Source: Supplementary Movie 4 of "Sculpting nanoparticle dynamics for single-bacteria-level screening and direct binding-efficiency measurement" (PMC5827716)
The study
The authors shine a 532 nm laser through a microlens into a microfluidic channel, making an array of bright spots (hotspots) that act as optical traps. Light pushes objects against the liquid flow. They study how particles move between traps and use this to test antibodies on single bacteria.

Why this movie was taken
It is the E. coli antibody test. Fixed E. coli were incubated with biotin-labelled antibody, either anti-E. coli or anti-S. flexneri, and held in a hotspot; streptavidin-coated silica beads (0.99 µm) then arrive. Laser 400 mW, flow about 50 µm/s. The file opens with a drawn schematic: (a) anti-E. coli, (b) anti-S. flexneri. In the filmed layout, the anti-E. coli sample is above and the anti-S. flexneri sample below. Red ellipses mark trapped E. coli. The images come from an inverted optical microscope; the blue streak's colour is not explained. Printed play speeds are 50% (top) and 17% (bottom); no clock or scale bar is visible in the frames seen. Printed sentences are the authors' interpretation.

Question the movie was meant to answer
What happens to the bead and the trapped bacteria when they meet, and does it depend on the antibody used?

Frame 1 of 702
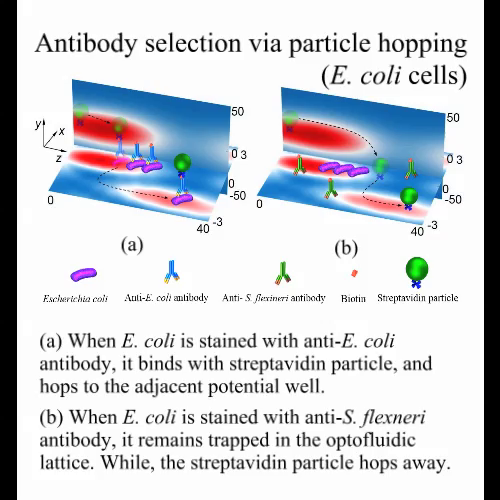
The system is a molecular chain that can tether a bacterium to a bead. Each fixed E. coli keeps its surface antigens but cannot swim or grow, so any movement must come from flow, light or a pull from something attached. An antibody's Fab arms grip antigens on the outer envelope, probably O-antigen sugars or outer-membrane proteins, since the exact epitope is not given. Biotin on the antibody then offers a handle for streptavidin on the silica bead, and that bond is known to be among the tightest non-covalent links. The selective step is therefore antibody recognition of the cell. E. coli and S. flexneri are close relatives, so whether anti-S. flexneri cross-reacts is a fair question.

The readout is mechanical: a tethered bead and cell should respond to drag and light as one body, whereas an unlinked cell should stay in its own trap.

No real cells have appeared yet, as this frame is a drawing of the authors' expectation. In (a), antibodies bridge cell and bead, and one bacterium travels with the bead to the neighbouring well. In (b), the antibodies float free of three trapped cells while the bead hops on alone. The filmed encounters still have to test this.

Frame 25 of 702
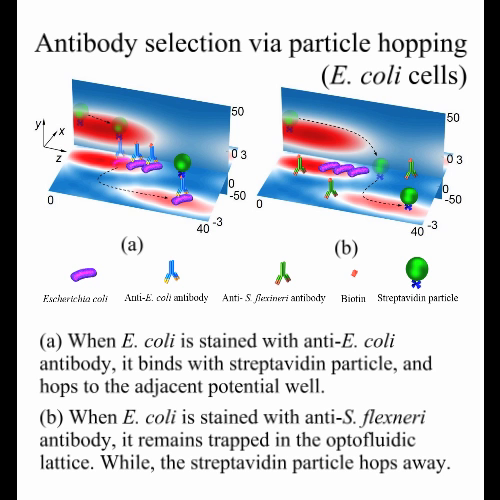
No bacterium or bead has been filmed yet: the same drawing stays on screen unchanged, so nothing has been learned about binding, and the cell-bead link remains a prediction.

The drawing does make clear what the comparison can separate. Both samples share fixed E. coli, biotin and streptavidin beads, and differ only in the antibody's target. If a bead stuck to the cell envelope non-specifically, it should probably carry cells away in the anti-S. flexneri sample too, so that sample serves as the control for stickiness as well as for cross-reaction.

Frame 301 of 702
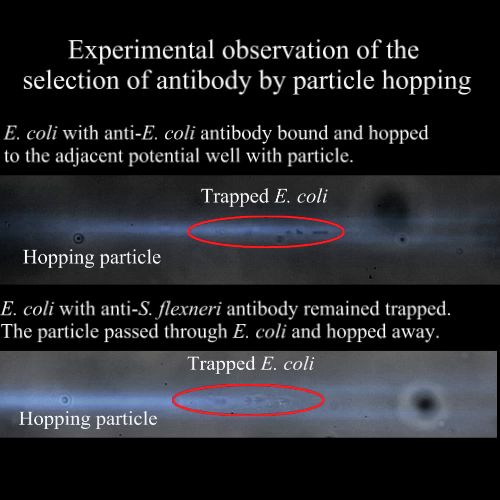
Fixed E. coli are now filmed for the first time, held in the hotspot in both samples before the labelled bead reaches them. In each, several small bodies lie strung along the light streak. The clearest in the anti-E. coli sample is a rod lying lengthwise along it, probably turned that way by flow and optical torque. Since these cells cannot swim, they presumably stay where the light's push balances drag. Their outlines are faint, as expected for cells optically close to water, and differences in depth make an exact count unreliable.

In both samples, a clear gap separates bead from cells, so neither can yet be tethered to the other. The antibodies are too small to see, and the printed outcomes remain claims to test. The approaches also differ: the anti-E. coli bead sits slightly beside the streak, the other within it, which could affect how closely each meets a cell. Another bead-like body already lies beyond the anti-E. coli cells and must not be mistaken for this bead later.

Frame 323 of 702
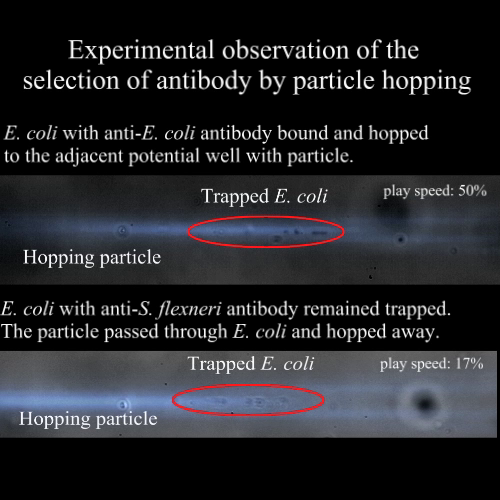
The bead is being driven toward the fixed E. coli in both samples, but neither has reached a cell, so the antibodies have not yet been tested. The anti-E. coli bead hardly moves at first, then slips from the edge into the light streak and speeds up. Light probably draws it in and then pushes harder where it is brighter. The cells keep their order and show only small shifts, presumably because their lower refractive index makes the same light push them more weakly.

The difference in approach noted earlier no longer holds: the anti-E. coli bead now lies in the streak, while the anti-S. flexneri bead has moved slightly off its axis. Speed may matter more. Allowing for the printed play speeds, and assuming equal magnification, the anti-S. flexneri bead travels at least twice as fast in real time. If that persists, it would have less time at each cell to form bonds, a difference unrelated to antibody specificity.

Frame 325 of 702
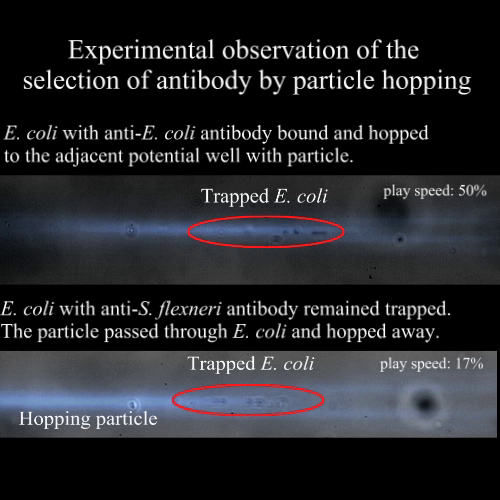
Both beads are closing on the fixed E. coli, but the antibody is still untested because neither bead has touched a cell. An antibody-biotin-streptavidin bridge is known to span only tens of nanometres, while several bead widths still separate each bead from its nearest visible cell. In both samples the cells hold their places, including the lengthwise rod in the anti-E. coli sample. The approaching beads are therefore not visibly disturbing them, either through the fluid or by altering the light that reaches them. Any later cell movement that begins with contact could then be put down to the encounter.

The two beads advance by nearly the same distance on screen. After correcting for play speed, and again assuming equal magnification, the anti-S. flexneri bead is about three times faster, so the concern about shorter contact time stands.

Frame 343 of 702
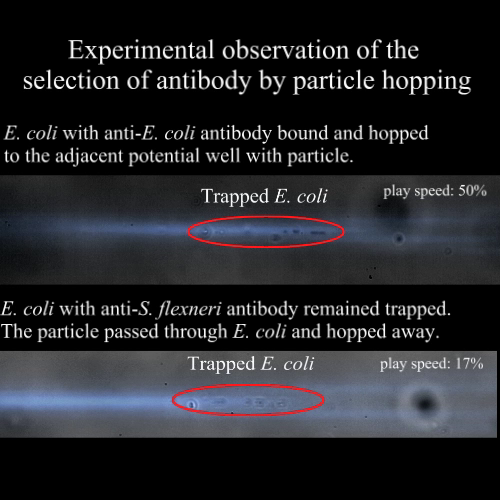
The beads have now entered the trapped groups, so binding becomes physically possible, but neither sample shows a tethered cell yet. The anti-E. coli bead is about one bead width short of the first faint bodies, a tiny dark dot with a small ringed body just beyond it. The anti-S. flexneri bead has reached a tiny dark body at the near edge of its group; whether that is a cell, and whether they touch or merely overlap at different depths, cannot be told. The clearer E. coli lie further along and largely keep their places in both samples, so light and drag still hold them without any visible pull from a bead.

Both beads lose roughly a third of their speed over this approach. The slowing starts before contact and occurs in both samples, so it probably reflects weaker light push along the beam, not a bond. The anti-E. coli bead covers somewhat more screen distance, so the earlier threefold estimate drops to about 2.3 times faster for the anti-S. flexneri bead, assuming equal magnification.

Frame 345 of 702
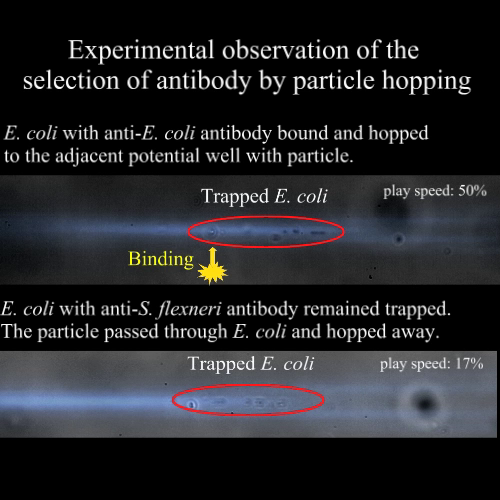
The anti-E. coli bead has closed on the two faint bodies in its path, so this is the first time the streptavidin could plausibly reach biotin on a cell. The bead moves forward by roughly half its apparent width and its leading edge now meets the tiny dark dot, while the ringed body just beyond it stays put. Either may be a fixed E. coli, perhaps seen end-on, though both are too faint to identify by shape. Since the antibody was added beforehand, any bond forming now would be streptavidin to biotin, probably many at once across the contact patch.

"Binding" is the authors' label, added here; the frames show proximity, not attachment. Simple contact or overlap at different depths would look the same. Binding would be supported if one of these bodies now leaves its place and travels with the bead.

The cells further along hold their positions. The anti-S. flexneri panel repeats the same image at its slower playback, so this is not evidence that its bead has stuck.

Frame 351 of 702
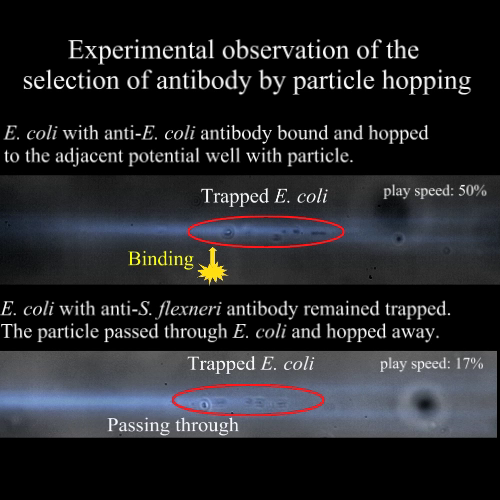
The two samples begin to differ here, though binding is not yet shown. In the anti-S. flexneri sample, the bead slips past the tiny dark body at the near edge of the group, which stays in place behind it. If that body is a cell, no bond held it to the bead, as expected when few antibodies coat the envelope; a pass at a different depth would look the same. The bead now reaches the first elongated E. coli, a more convincing test, which so far has not moved.

In the anti-E. coli sample, the bead advances over the spot where the dark dot and the ringed body lay, and neither can be made out behind it. Either may be travelling with the bead through antibody-biotin-streptavidin links, or be pushed along or hidden beneath it. The other cells hold their places.

Neither bead visibly stalls. The anti-S. flexneri bead remains a little over twice as fast after play-speed correction, so its shorter contact time is still a possible confounder.

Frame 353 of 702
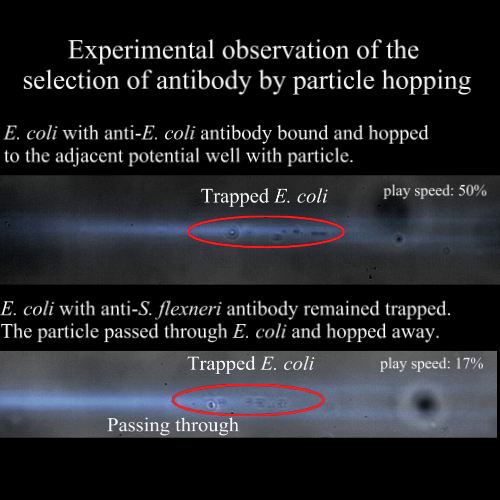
The anti-S. flexneri bead is now testing a recognisable cell. It moves over the near end of the first elongated E. coli, whose far end stays in place, so the cell is neither pushed nor dragged. That would be expected if its envelope carries little antibody and therefore little biotin, but the bead has not cleared the cell, and could be passing at another depth. The tiny body behind still holds its position.

In the anti-E. coli sample, the bead moves a shorter distance and still leaves nothing visible behind, which keeps a captured cell possible without showing one. The "Binding" label has gone, but no separate cell outline can be made out on the bead. The next faint body and the clearer E. coli beyond remain in place.

The speed difference is larger in this step, roughly fivefold after play-speed correction. An attached cell could add drag, but slowed playback makes motion jump between repeated images, so one step cannot show this.

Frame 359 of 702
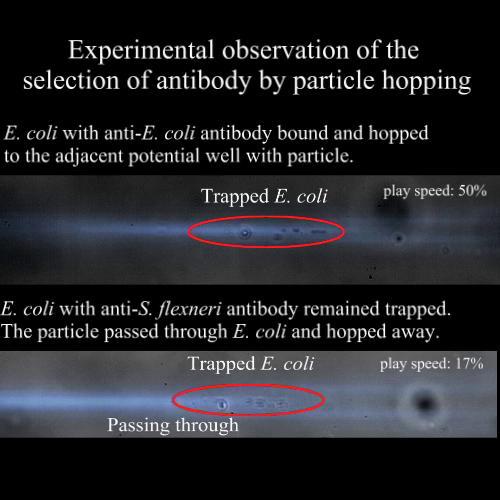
The anti-E. coli bead now meets another faint body further along, a dark one and presumably another fixed cell, giving its streptavidin a new chance to find biotin. The bead advances about one apparent bead width, the dark body can no longer be seen as separate, and a distinct dark nub now sits on the bead's leading rim. The nub is probably that body pressed against the bead, since the rim had no such mark just before. A bond is possible, but light drives the bead forward while flow pushes a cell back against it, so contact alone could hold it there.

Behind the bead, the small ringed body reappears about half a bead width further along than before, so it was nudged and passed. The tiny dark dot that lay beside it does not reappear; it may be captured, hidden or out of focus. The clearer cells ahead remain trapped.

The anti-S. flexneri bead moves further over the first elongated E. coli, largely covering it, while the cells beyond keep their places. Release cannot be judged until the bead clears that cell.

The speed gap falls back to about 2.6-fold after play-speed correction, so it gives no support for extra drag from a tethered cell.

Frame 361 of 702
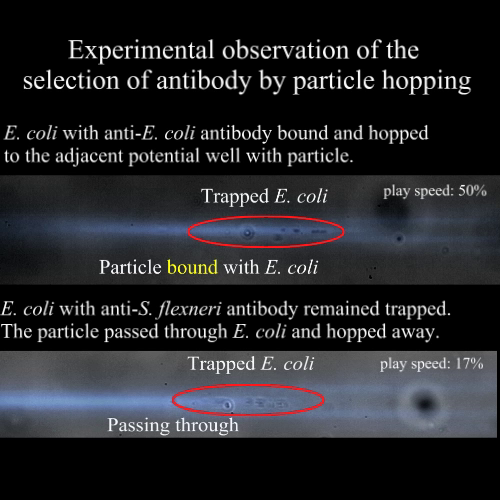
The two samples now look different at the bead itself. In the anti-E. coli sample, the dark nub on the leading rim moves forward with the bead, at the same distance from its centre, and the dark body's old place stays empty. Something small, presumably that cell, is therefore being carried, and the authors' new "bound" label appears at this point. Antibody, biotin and streptavidin could hold it, but a cell pushed ahead by the bead, or held in light the bead focuses forward, would look the same over so short a step. The ringed body behind stays where the bead passed it.

The anti-S. flexneri bead is letting a recognisable cell go. As it moves on, the dark elongated E. coli it had covered reappears behind it, near its old place, neither dragged along nor turned. That fits too little biotin on the envelope to form a lasting link, although a pass at a different depth, or too brief a contact, would look the same. The cells ahead stay trapped.

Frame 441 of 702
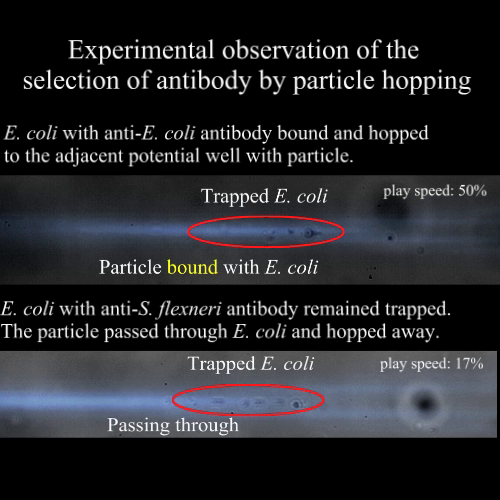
The anti-E. coli bead carries its dark nub ahead of it for about two bead widths in all, staying on the leading rim, until the bead reaches the next cells and the nub merges with them. A small ringed body then appears behind the bead, where none had been visible. It may be the carried body left behind, or another small body uncovered or brought into focus, so a lasting bond is not shown. Carrying over this distance fits an antibody tether but also simple pushing.

Passing without capture also occurs in both samples. The anti-S. flexneri bead crosses the elongated E. coli, which reappear behind it one after another near their old places. The anti-E. coli bead likewise leaves behind the clearer bodies that had lain ahead of it, slightly shifted opposite to its travel. Those may have lain at another depth, carried too little accessible biotin, or never met the streptavidin correctly.

The anti-E. coli bead now overlaps the near end of the lengthwise rod, its clearest encounter yet. The rod's far end has shifted at most half a bead width, against the bead's travel, so it is not being pushed ahead.

Both beads slow markedly. Because the control slows too, the likely cause is weaker light push against flow beyond the brightest region, rather than a tethered cell's drag.

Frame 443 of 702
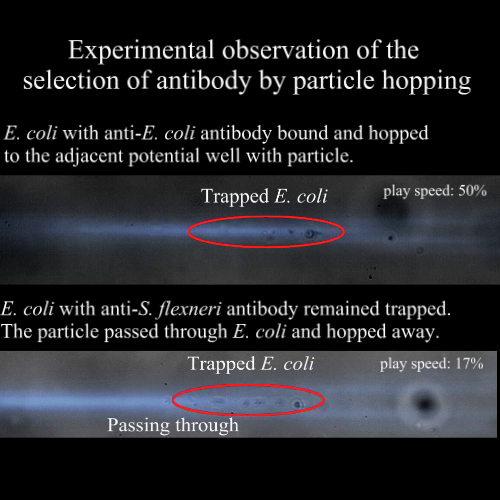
Little changes: both beads only creep forward, by a small fraction of their width, while the trapped E. coli hold their places. The slow phase seen in both samples therefore continues, as expected where light push and flow drag nearly balance.

In the anti-E. coli sample, the lethargic bead stays over the near end of the lengthwise rod, whose far end still projects ahead. This lingering should give streptavidin more time to find biotin and add bonds, if the surfaces really touch. A step this small cannot show whether the rod moves with the bead, and the loss of the "bound" label is only an editing change. The bodies left behind remain in place, so they are still untethered.

The anti-S. flexneri bead edges further from the elongated cells behind it, and none follows, which continues the release already seen.

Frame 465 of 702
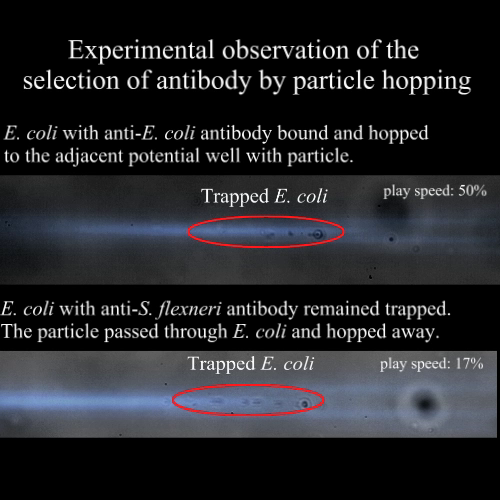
The anti-E. coli bead now slides along the lengthwise rod, from its near end to its far end. The part that projected ahead gradually disappears under the bead, and a dark stub emerges close behind it. The simplest reading is that the rod has stayed almost in place while the bead moved over it, so at this point the bead is not rigidly fixed to the near end. A link could still form at the far end, leaving the rod to trail, or the stub could be another cell. A small dark speck further back may be a body just uncovered. The test is whether the stub keeps following the bead.

The anti-S. flexneri bead moves further from the last elongated E. coli, and the gap widens because that cell stays behind, shifted slightly the opposite way. This strengthens the case for release.

Both beads cover similar screen distances, so the control is still roughly 2.5 to 3 times faster after play-speed correction, assuming equal magnification.

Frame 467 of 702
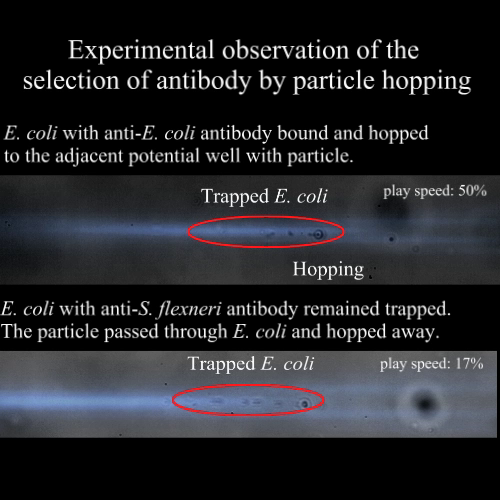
The anti-E. coli bead barely advances, by far less than its own width, so the trailing-stub test stays open: the dark stub still touches the bead, but a step this small cannot show whether it is being towed or simply lies beside it. The small speck and the other E. coli further back keep their places, so those cells remain untethered and held by light against flow.

"Hopping" is the authors' label, added here before any jump is visible; the bead is still within the cell group's hotspot. If streptavidin has bonded to biotin on the rod, probably near its far end, the stub should leave with the bead at a fixed distance once light carries the bead toward the next well. If not, a gap should open, as it did behind the anti-S. flexneri bead.

The anti-S. flexneri bead and its cells show no clear change, possibly a repeated image at the slower playback, so this pause says nothing about binding.

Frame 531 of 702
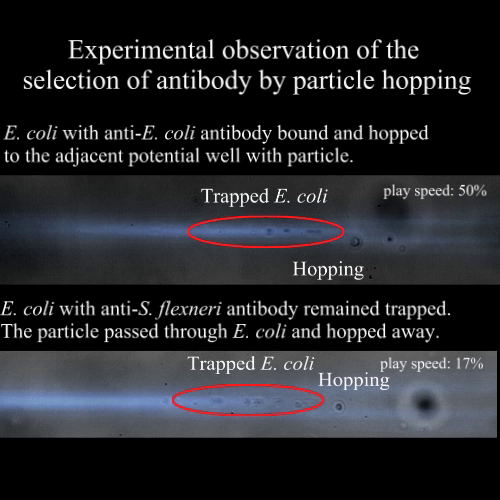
The bead now leaves both trapped groups, and the trailing-stub test goes against capture of the lengthwise rod. In the anti-E. coli sample, the stub lengthens into a complete rod that stays almost in place while a clear gap opens behind the bead. No lasting streptavidin-biotin link can therefore hold that rod, despite their prolonged overlap. The bead also slips sideways off the streak's axis, probably drawn by light toward a neighbouring path.

The departing anti-E. coli bead shows a dark crescent on one side and is about 1.2 to 1.3 times longer along its travel than across, whereas before contact it was round. The anti-S. flexneri bead keeps a more even outline. A small cell held against the anti-E. coli bead, perhaps the nub it carried earlier, could do this, but defocus or uneven light could produce it too.

The anti-S. flexneri bead likewise uncovers faint bodies, presumably cells, that remain with the other E. coli. Release is thus visible in both samples, and the antibody difference rests on a small passenger that is not resolved as a rod. Their similar screen distances keep the control almost threefold faster after play-speed correction, assuming equal magnification.

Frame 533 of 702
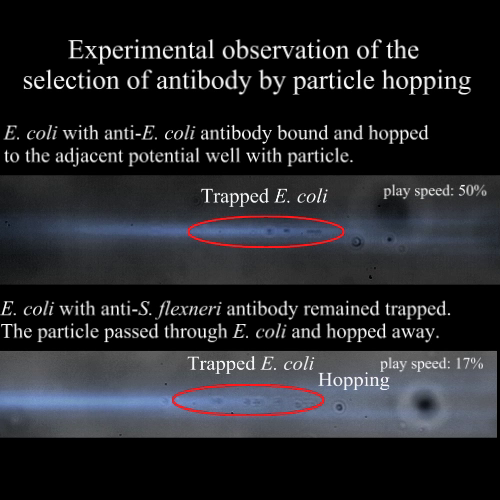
Both beads have only begun to creep away from the trapped E. coli, so this brief step adds little about binding. In the anti-E. coli sample the lengthwise rod stays where it was released, and the other visible cells also keep their places. In the anti-S. flexneri sample the cells hold too. Light and drag therefore still balance on these cells, with no sign of a tether pulling them after the bead.

The anti-E. coli bead keeps its dark, one-sided crescent. If that is a small cell bound through antibody, biotin and streptavidin, it should stay attached as the bead moves on, but so short a persistence cannot rule out defocus or uneven light. The bead is also still short of the dark body ahead, so "hopping" to an adjacent well has started at most, and a bead carrying a cell there remains unproven.

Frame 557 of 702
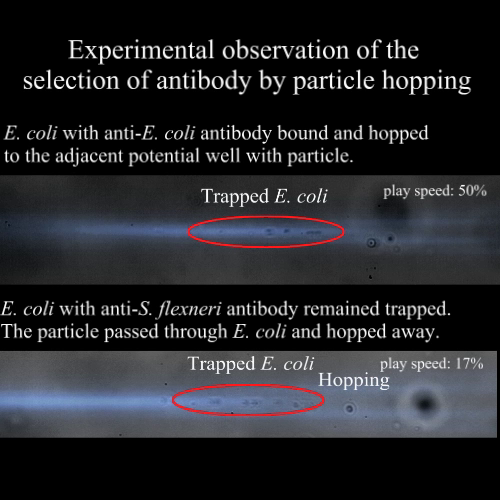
Light keeps carrying both beads away from the trapped E. coli, and no clearly resolved cell follows either one. In the anti-E. coli sample, the lengthwise rod and its neighbours stay near their places while the gap behind the bead grows. This confirms that the rod was released. The anti-S. flexneri cells also stay behind, with at most a slight shift opposite to the bead's travel.

The crescent on the anti-E. coli bead turns into a ring around a dark centre, as a change in bead depth would probably cause, but the ring remains lopsided, with its dark border thicker on the leading side. The bead was concentric before it met any cell, so a small body held on the leading side remains possible; uneven light could do the same. The control bead shows no such leading bulge. The anti-E. coli bead nears the dark body ahead but does not reach it.

The anti-E. coli bead now covers more screen distance, so the control's speed advantage falls to about twofold after play-speed correction, assuming equal magnification. A tethered cell's extra drag therefore gains no support; local light intensity is a likelier cause.

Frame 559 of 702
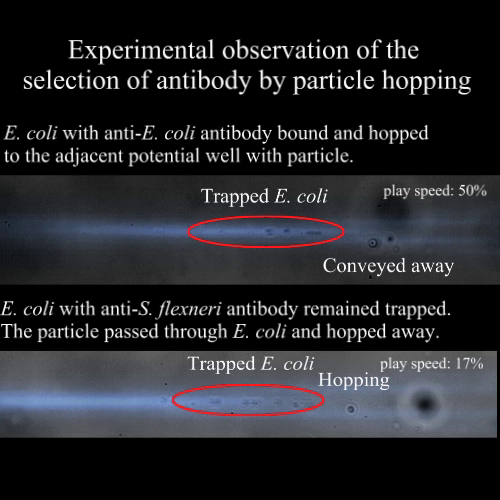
Light carries both beads only slightly further from the trapped E. coli, so this step neither adds evidence for a tethered cell nor removes it. In the anti-E. coli sample, the lengthwise rod and its neighbours stay where the bead left them, which is what untethered cells should do while light and drag still balance on them. The anti-S. flexneri cells also hold their places.

"Conveyed away" is the authors' new label and implies that a bacterium is travelling with the anti-E. coli bead. If antibody, biotin and streptavidin do link one to it, it would have to be a small cell lying against or beneath the bead, because no separate cell outline can be made out there. The dark body ahead of the bead keeps its place and is not yet touched, so it should not be mistaken for a captured cell. Whether anything stays attached as the bead passes that body is still open.

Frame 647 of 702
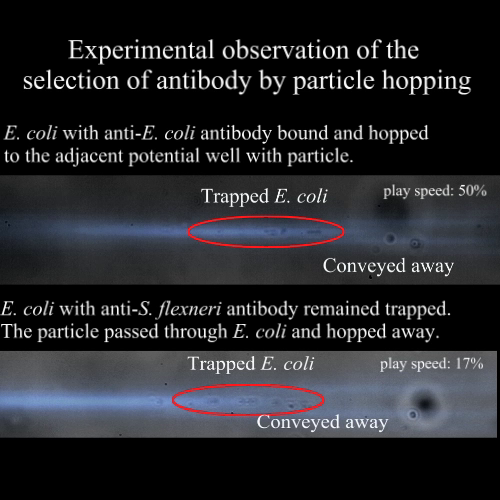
Light carries both beads further from the trapped groups, and none of the clearly resolved E. coli follows either one. The anti-E. coli bead overlaps the dark body ahead and then separates from it without pausing. That body stays near its old place with softer contrast, so it was passed rather than captured. The lengthwise rod and its neighbours also hold their positions.

Beyond this pass, the anti-E. coli bead shows a more irregular, lobed outline, while the anti-S. flexneri bead keeps a rounder ring. A small cell tethered through antibody, biotin and streptavidin could do this, but so could defocus.

"Conveyed away" now appears for the control too, so my reading that the label implies a travelling bacterium was too strong.

The control bead speeds up while its cells stay behind, a few slipping slightly back. It is roughly fourfold faster after play-speed correction, assuming equal magnification, but a different light path could explain this as well as tethered-cell drag.

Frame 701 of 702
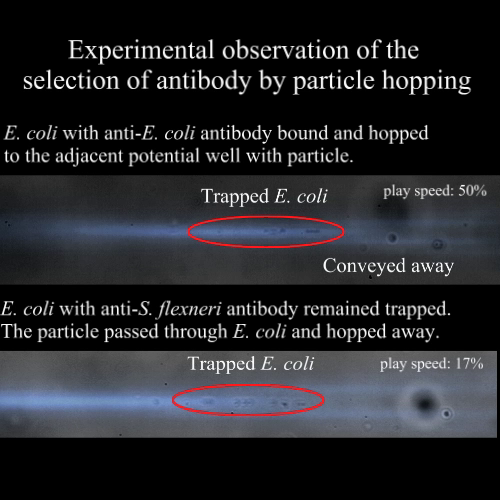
The anti-E. coli bead keeps its lobed outline while light carries it about two bead widths further, leaving the passed dark body behind. The lobe stays on the leading side, and the same bead was concentric before it met any cell, which modestly favours something small riding on it, as a cell held by antibody, biotin and streptavidin would. However, no rod can be made out, and a bead at a different depth or in uneven light could look irregular. The anti-S. flexneri bead keeps a smooth ring as it travels past a large out-of-focus object.

All the clearly resolved E. coli stay behind. Of the three faint bodies that first lay in the anti-E. coli bead's path, at most two can now be accounted for in the trap, so one may have left with the bead or gone out of focus. The anti-S. flexneri cells slip slightly opposite to the bead's travel, presumably because drag slightly outweighs light's push on them.

The control bead is now about 4.5 times faster after play-speed correction, assuming equal magnification. One tethered cell would probably not add that much drag, and the control was already faster before contact.

The movie ends with clear release in the control and mostly release with anti-E. coli, plus one small body that was carried for a while and may still be attached.

